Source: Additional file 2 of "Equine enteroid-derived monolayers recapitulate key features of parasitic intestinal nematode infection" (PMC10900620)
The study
The authors grow stem-cell-derived organoids from horse small intestine (mid-jejunum) as flat, open epithelial monolayers, so that nematode larvae can be added directly to the apical surface. They expose the layers to infective third-stage larvae (L3) of three horse parasites, and in other experiments to the cytokines IL-4 and IL-13, and examine the epithelium.

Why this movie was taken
It is part of the live-cell imaging of larvae together with the epithelium. Monolayers were grown on alumina membranes in custom imaging chambers for 5-6 days, then given a mix of 15-20 larvae each of Parascaris univalens, Strongylus vulgaris and cyathostomins. This movie shows a P. univalens L3 at the apical side after two days of co-incubation. Single panel, grey-scale differential interference contrast (DIC), 60x objective, seen from above at 37 °C; no fluorescent marker. 30 frames; the interval between frames is not stated. Scale bar 50 µm.

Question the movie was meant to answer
What does a larva do at the apical surface of the monolayer, and how does it interact with the epithelial cells?

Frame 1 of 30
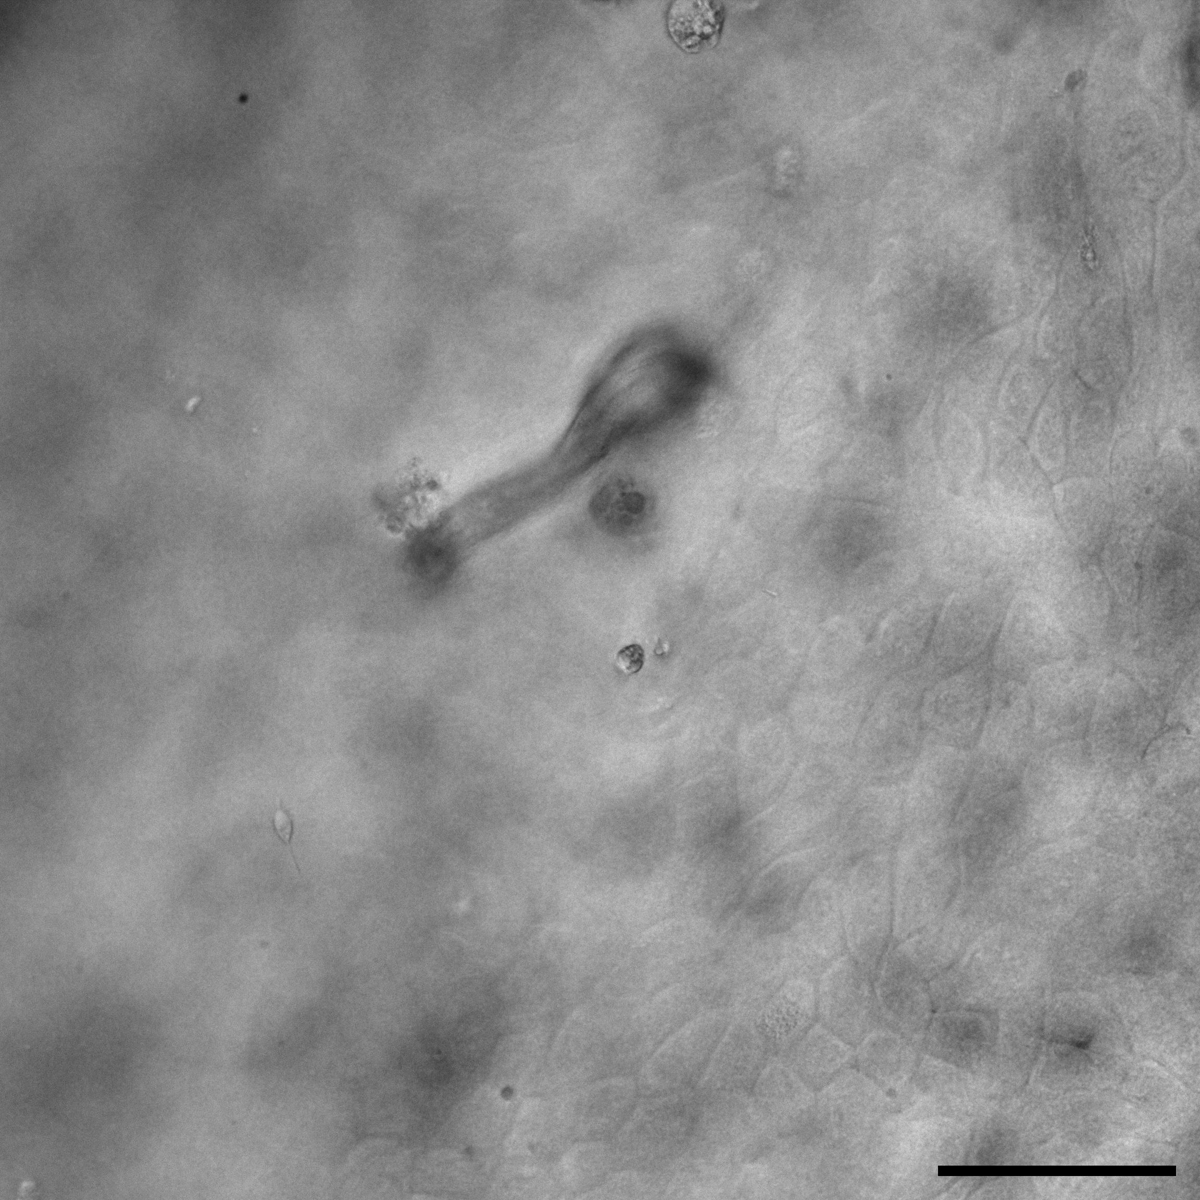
A *Parascaris* L3 is lying at the apical face of a horse jejunal epithelium, the barrier it would have to cross in a foal's gut. Stem-cell-derived enterocytes and secretory cells, such as mucus-producing goblet cells, normally form this sheet; tight junctions seal it, and dying or surplus cells are extruded into the lumen. In the horse, larvae hatched from swallowed eggs penetrate the intestinal wall and migrate through liver and lungs. The larva moves by bending a pressurised, cuticle-covered body with longitudinal muscles. With no immune cells, host peristalsis or flow in the dish, the experiment asks what larva and epithelium do to each other directly.

After two days together, the epithelium still shows closely apposed polygonal cells where it is in focus, although DIC cannot report whether its junctions are sealed. The larva is bent into a tight loop, with a straighter stretch ending beside a granular clump, probably shed cells or debris. It is blurred while nearby cell borders are sharp, so this part of the body probably lies above the sheet rather than within it. Rounded, granular bodies nearby are probably extruded cells, but they cannot be blamed on the larva. One frame cannot show whether it is moving, attached or probing.

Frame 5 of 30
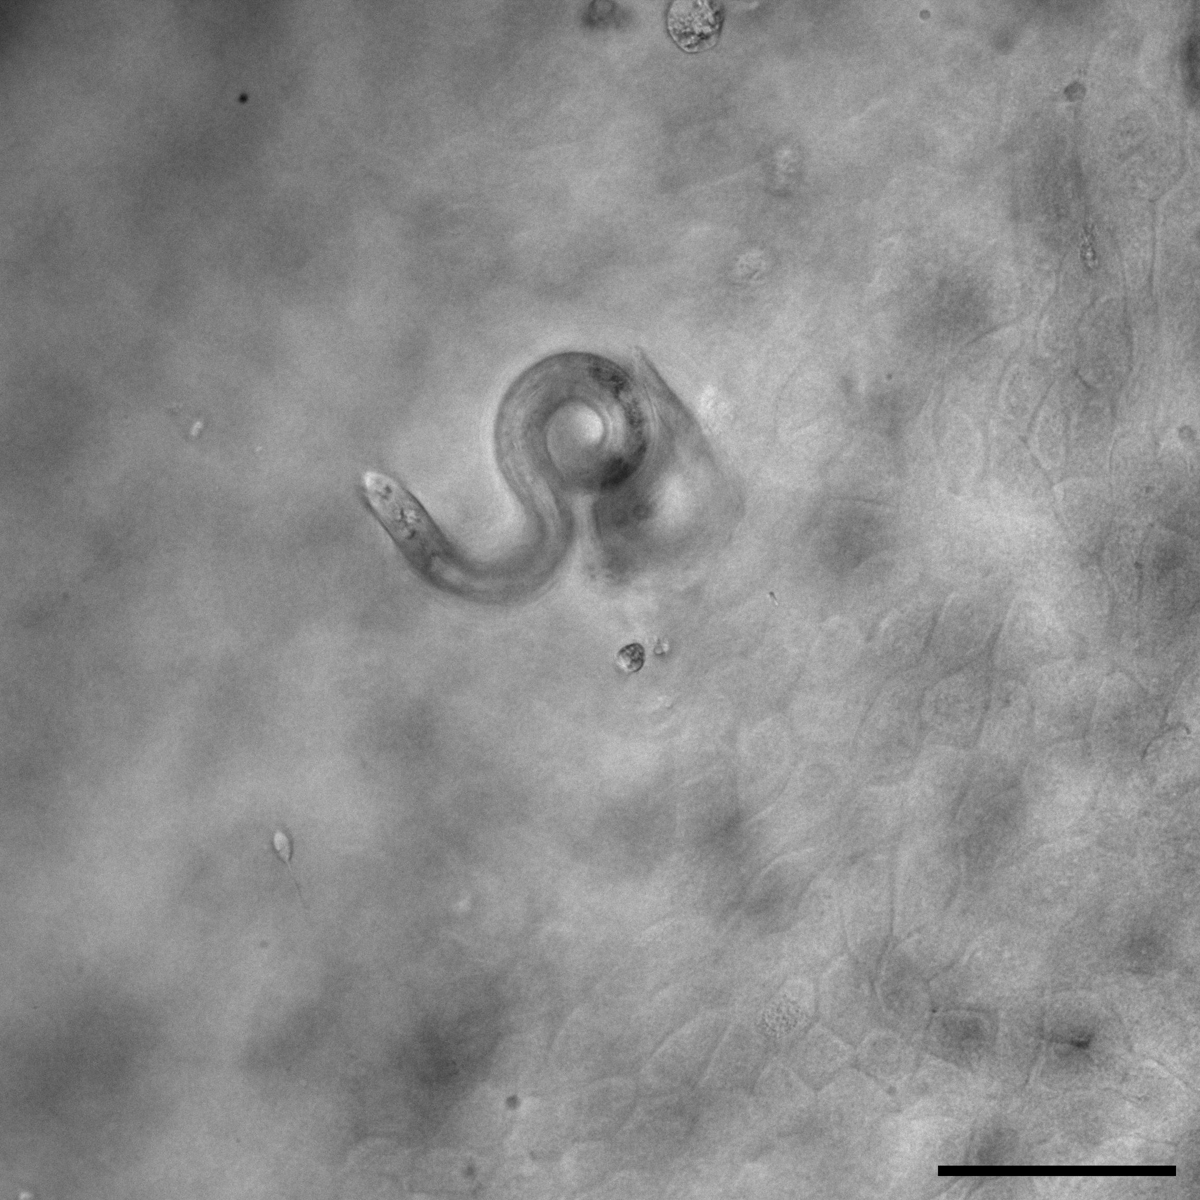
The larva is alive and strongly motile after two days: its tight loop rounds into a ring-like coil, while the blunt end swings away from the sheet's plane and back, then curls the opposite way. Longitudinal muscle probably shortens on one side while the pressurised body and cuticle supply the restoring force. Nematodes bend mainly dorsoventrally, so rolling probably helps it coil in three dimensions. Dark granules along the coiled mid-body are probably stores in its intestinal cells.

The larva makes little net progress, as expected where there is too little resistance to push against; it could also be held somewhere out of focus. The clump beside the blunt end disappears from its place as that end sweeps past, so it was probably dislodged or stuck to the larva. Nearby epithelial cells keep their outlines, with no visible entry. The dark round body I counted among the extruded cells is about 13 µm across, granular, with one large inclusion, so it is a cell rather than part of the larva. A blurred stretch of the worm swings across its place, and similar granules then lie roughly 12 µm farther from the coil, so the larva has probably pushed or swept it aside.

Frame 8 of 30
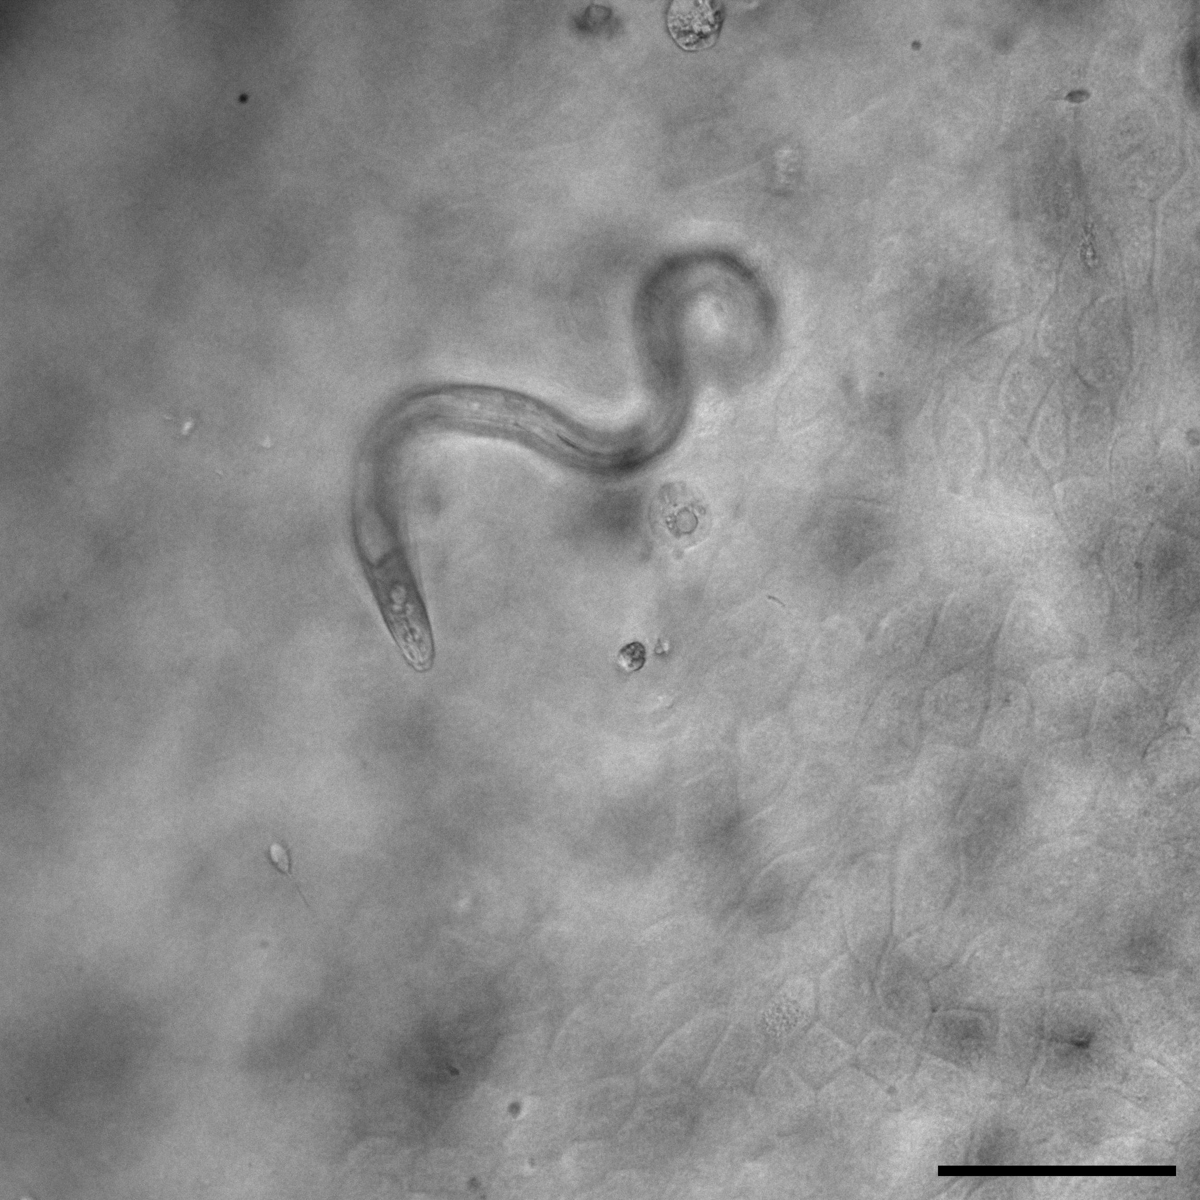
The larva changes from coiling to a large reversal of its bends. It first holds much the same posture, then draws its trailing part into a tight ring, and finally opens into a longer S whose blunt end swings to the opposite side. Longitudinal muscle probably relaxes on the shortened side while the other side contracts. The remaining loop shifts by roughly 30 µm, more than two body widths, and blurs, so it has left the focal plane.

The rounded, granular cell with a large round inclusion comes clear of the coil and travels about 20 µm the way the coil goes, while a smaller body nearby stays put. It is probably an extruded cell pushed or stirred by the larva. Outlines in the visible sheet hold, with no entry. The blunt end's thin oblique partition could mark the rectum, so its sweeping should not yet be read as head probing.

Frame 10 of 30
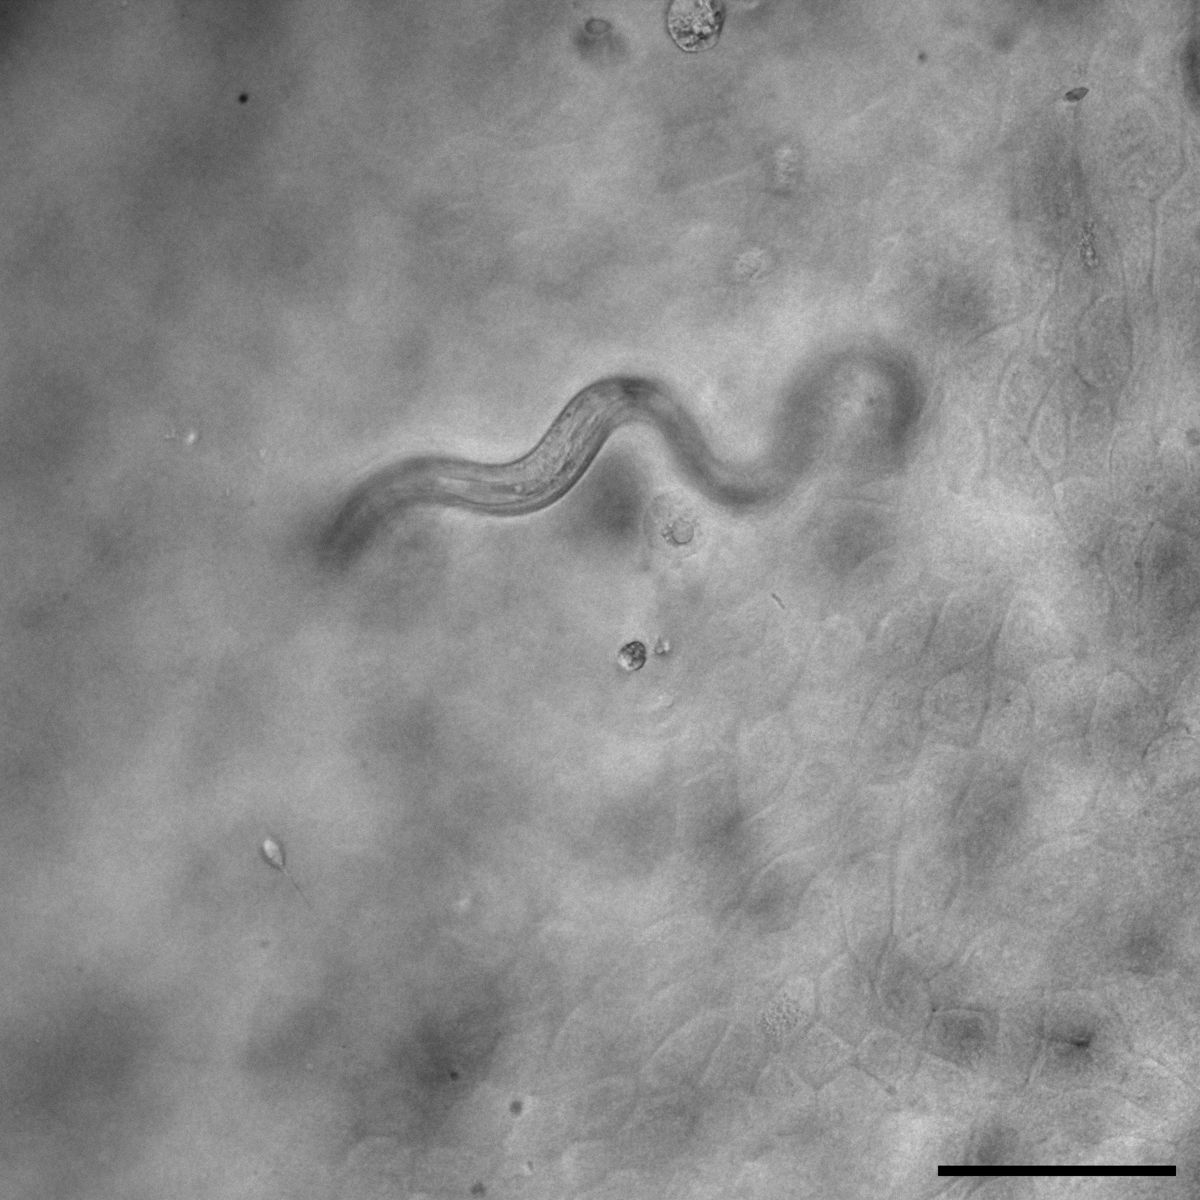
The larva goes from a hooked posture with a coil to a more regular undulation, with several alternating bends along its length. Muscle on opposite sides now probably shortens at successive points along the body, though the frames are too far apart to show which way the wave travels. The blunt end first whips over to the opposite side, then drops out of focus, while the looped part moves away by roughly 30 µm. The blunt end does not follow, so the larva is mainly uncoiling rather than advancing.

The cell with the round inclusion shifts only a few micrometres although the body bends beside it, so it may be loosely held or at another height. A granular clump appears against the bend near the blunt end, then is gone from there. It could be stuck to the larva or simply stirred by it.

Visible epithelial outlines hold. The blurred end is not evidence of burrowing: it lies where no cell borders are in focus, so contact there cannot be judged.

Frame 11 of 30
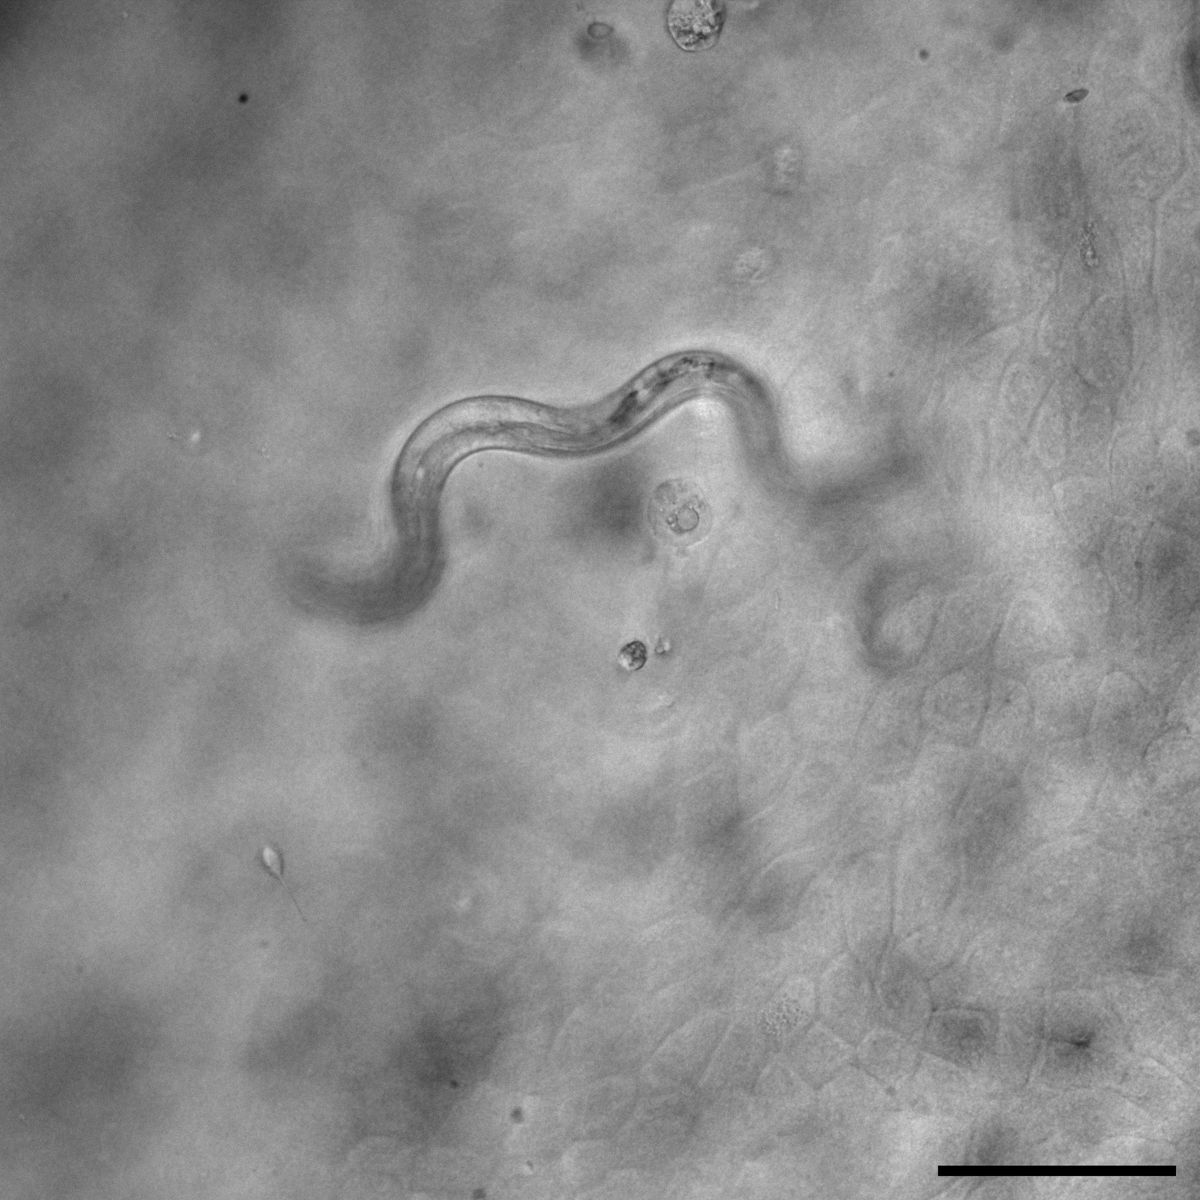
The larva keeps undulating and rolling in place instead of travelling. The raised loop toward the epithelium opens out, while the opposite end curls into a new blurred bend. The mid-body crest shifts about 15 µm toward the epithelium, but that far end does not follow, so muscle contraction is redistributing the bends rather than driving the worm steadily forward.

The mid-body comes into focus and shows dark granules, probably intestinal stores, on one side of the body, with a clearer stretch toward the blunt end. That stretch could contain the pharynx, which would make this the head and weakens my rectum suggestion; focus leaves it open.

A blurred hook now lies over nearby cells, probably the other end of the larva dipping out of focus and back. Borders beside it remain visible, so it is passing across the sheet, with no sign of entry. The cell with the round inclusion moves only a few micrometres and sharpens to show several vacuoles, consistent with a degenerating shed cell shifting in height.

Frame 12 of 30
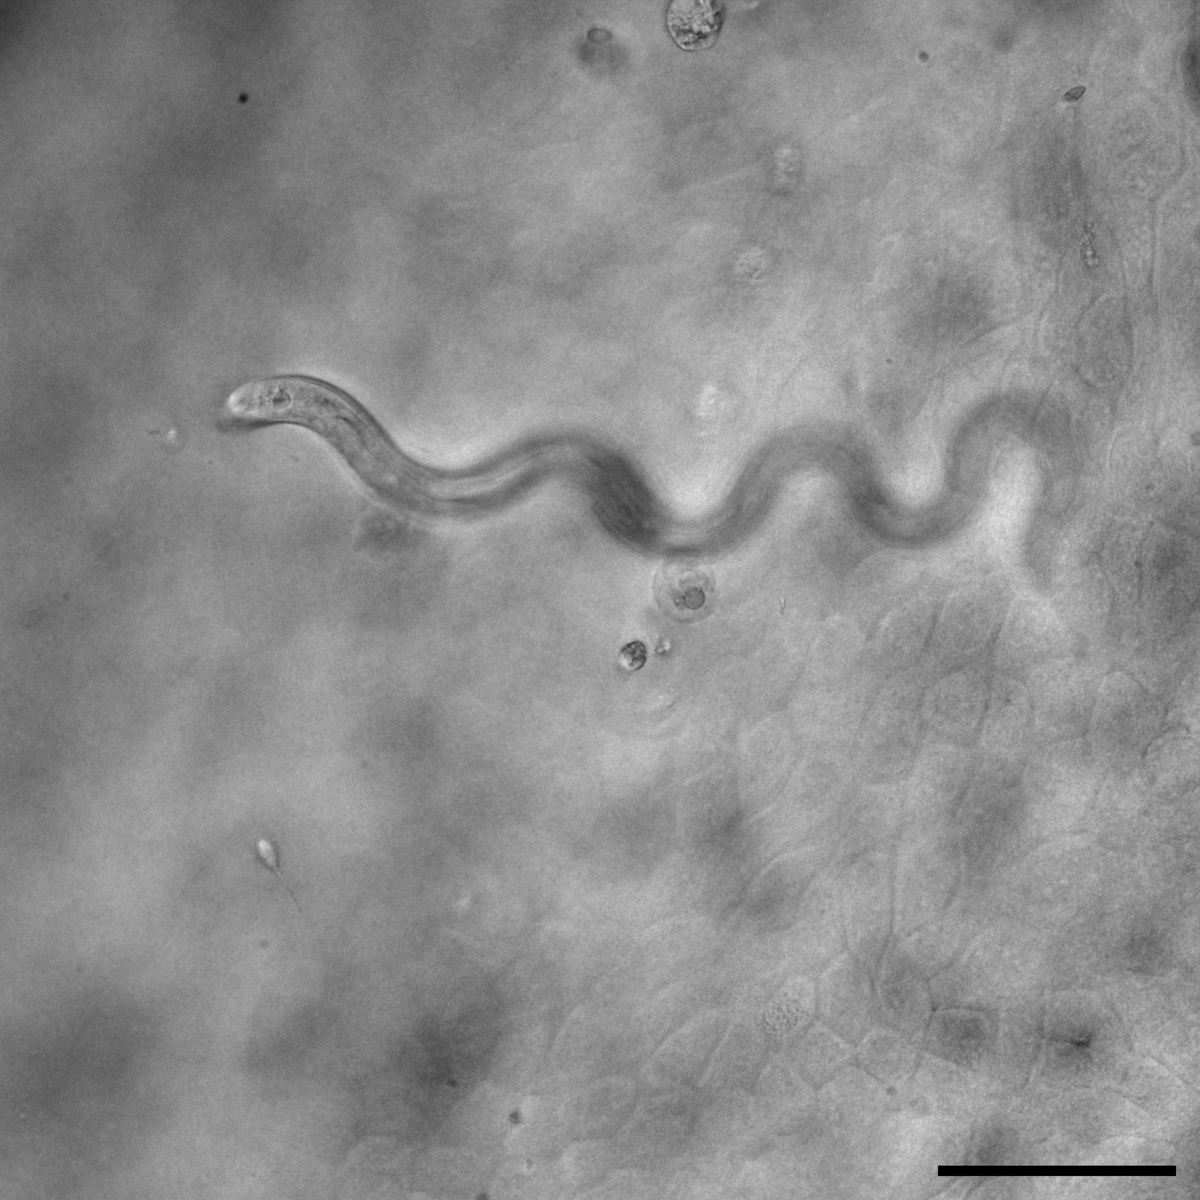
The larva goes from an irregular, partly rolled posture to a nearly regular train of alternating bends along most of its body, so dorsal and ventral muscle are probably shortening in turn. It still gains little ground: its ends spread in opposite directions, from about 125 to 175 µm apart, which fits a worm straightening out with little grip rather than crawling. The bends become closer together and blurrier toward the epithelial side, where the body probably tilts out of focus. Its darkest stretch now lies over a blurred dark spot that was already beside it, so that darkness cannot be used to follow the intestinal granules.

A bend now presses against the vacuolated cell, which has moved about 15 µm away while the small body beside it stays put. This is the clearest sign of a loose cell being pushed, and weakens my idea that it is held in place.

The hook has left the epithelial cells and their borders remain, supporting passage across them. The blunt end sharpens to show a clear tip and internal granules, but no mouthparts or anus, so head or tail remains open.

